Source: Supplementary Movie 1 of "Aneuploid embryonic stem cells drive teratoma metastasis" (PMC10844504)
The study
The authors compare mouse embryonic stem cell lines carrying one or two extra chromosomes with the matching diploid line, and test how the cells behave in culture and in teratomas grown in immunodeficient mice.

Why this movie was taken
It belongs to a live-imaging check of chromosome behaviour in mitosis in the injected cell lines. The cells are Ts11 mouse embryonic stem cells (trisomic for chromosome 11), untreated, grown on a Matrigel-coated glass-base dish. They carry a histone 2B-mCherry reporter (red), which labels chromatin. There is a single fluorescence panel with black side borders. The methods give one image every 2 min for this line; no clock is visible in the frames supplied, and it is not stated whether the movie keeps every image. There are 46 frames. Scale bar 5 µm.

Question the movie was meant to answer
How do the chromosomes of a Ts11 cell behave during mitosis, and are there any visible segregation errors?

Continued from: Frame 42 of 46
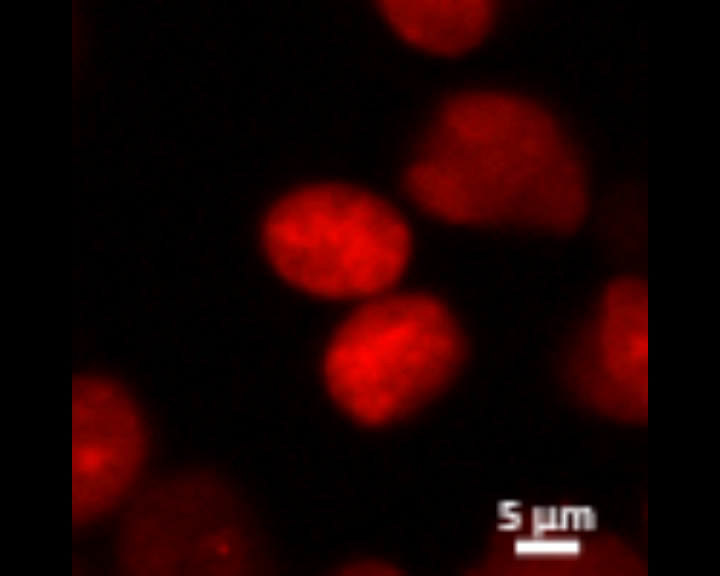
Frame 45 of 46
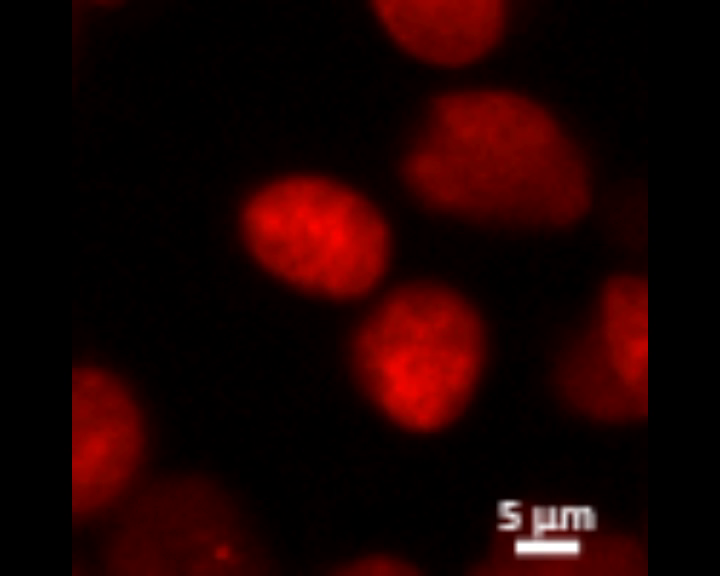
Both daughters now have early G1-like nuclei whose rapid expansion has levelled off, about 46 min after anaphase was first seen if every image was kept. The second daughter's bright streak breaks into a mottled network by frame 44 and its outline becomes rounder, about 11 by 9.5 µm, but its area stays near 75 µm², so chromatin is being redistributed inside a nucleus that has stopped growing in this plane. One half stays brighter at frame 45, perhaps from tilt or uneven decondensation. The first daughter likewise changes little in area or brightness.

The nuclei move steadily apart, from about 10 to 13 µm between centres, as their axis turns another 15°. Respreading and crawling could do this, although the second nucleus also rotates its long axis. A midbody could still connect the cells, unseen with H2B.

The nuclei separate without drawing out a visible chromatin thread, which strengthens the case against a thick bridge. No micronucleus is resolved. This division shows no visible segregation error in this plane, but equal chromosome numbers remain untested.

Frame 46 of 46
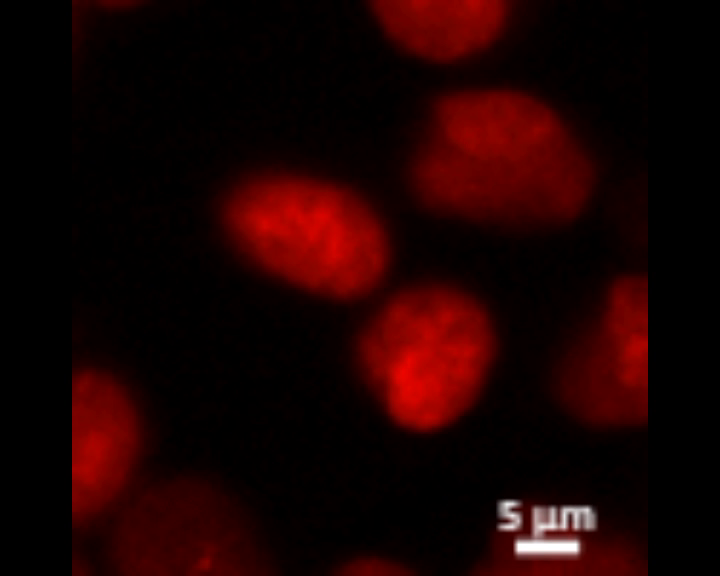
The daughter that lost its saturation first now reaches farther outward as a longer early G1-like nucleus, perhaps because its cell spreads or crawls on the Matrigel. Its end facing its sister stays put while the outer end advances about 1 µm and tapers, so its length goes from about 12 to 13 µm. The outer end also blurs and the nucleus dims, so part of this lengthening is that end tilting out of focus; with a single image, true stretching is likely only in part. The sister shifts about 0.5 µm and shows a clearer mottled network. Its brighter part narrows to one flank, favouring a fold, tilt or uneven thickness over general delay in decondensation.

No thread is drawn out between the nuclei and no micronucleus lies beside either. About 48 min after anaphase was first seen, if every image was kept, this Ts11 cell has divided without a visible laggard, bridge or micronucleus in this plane; its late-aligning chromosomes had no separate counterpart once the sisters parted. One cell cannot give an error rate, and whether each daughter received three copies of chromosome 11 is not shown.

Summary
A dividing stem cell compacts its replicated DNA, attaches each chromosome to the spindle, separates the sisters and rebuilds two nuclei. H2B-mCherry reports only the chromatin. Times assume every 2-min image was kept, with frame 1 as zero.

The central cell begins with a closed, indented nucleus, smooths it by about 8 min, and condenses its chromatin into threads by about 18 min. The nuclear outline breaks up between 20 and 22 min, as expected when the envelope fails. Chromosomes congress into a band by 32 min, with at least one aligning late, and form a compact plate by 36 min that turns about 35°. Sister sets are first apart at 42 min and reach about 16 µm separation at 46 min. Spindle and cohesin activity are inferred.

The daughters then rock against each other and one leaves focus. Their chromatin shows its first loosening by about 68–70 min. The two nuclei decondense within about 2 min of each other, reach similar sizes (about 75 µm² in this plane) by about 80 min, and stay separate through 90 min. Completed cytokinesis is inferred.

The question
In this Ts11 cell the chromosomes condense, align and separate with no visible segregation error, and alignment to anaphase proceeds without obvious delay. Late chromosomes are clear at frames 15–17, and a little chromatin still sticks out of one plate end at frames 18 and 20–21, but nothing is left behind once the sisters part. Frames 22–24 show separation; the near-touching arms at frame 22 clear by frame 23, leaving a gap as dark as background. The same reporter shows an obvious anaphase bridge in the study's Ts6 movie, so a bridge like that would have been seen here in plane. Frames 36–46 show two rounded nuclei with nearly equal H2B signal and no resolved micronucleus.

The movie answers the question partly. It is clear for gross errors in this plane, but blur at frames 25–34 weakens the test. Saturation prevents counting, ultrafine bridges would be missed, and one cell gives no error rate or diploid comparison. In human trisomy 13 amniocytes, where lagging chromosomes are more frequent than in euploid cells, only 7 of 26 live cells showed them (PMC4443816), so one clean division is expected even if the rate is raised.

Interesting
The plate turns about 35° just before anaphase (frames 19–21), mostly in the last step. Cortical dynein pulling on astral microtubules could be orienting the spindle toward neighbour or matrix contacts. The turn is clear; its cause is a guess. Labelling tubulin and membrane in 3D, and depleting LGN or NuMA, would test it.

Chromatin keeps appearing at one end of the plate (the thread at frame 17, a blurred lobe at 18, a spot at 20–21), until the image before the sisters part. It could be one slow chromosome at the spindle's edge or different arms coming in and out of focus, so I am only weakly confident. Kinetochore and chromosome 11 labels in z-stacks, in many Ts11 and diploid cells, would show which chromosome it is and whether the checkpoint waits for it.

The smooth-textured neighbour nucleus changes from triangular to horned to blocky to rounded to concave to nearly straight-sided (frames 1, 8, 12, 25, 36, 46). This suggests a soft nucleus deformed by cell forces, although rotation, or another nucleus overlapping its brighter zone, adds uncertainty. The shape change is clear, its source is not: its concavity returned as the daughter moved away. Actin and membrane labels, with myosin inhibition, would separate its own contractility from pushing by neighbours.

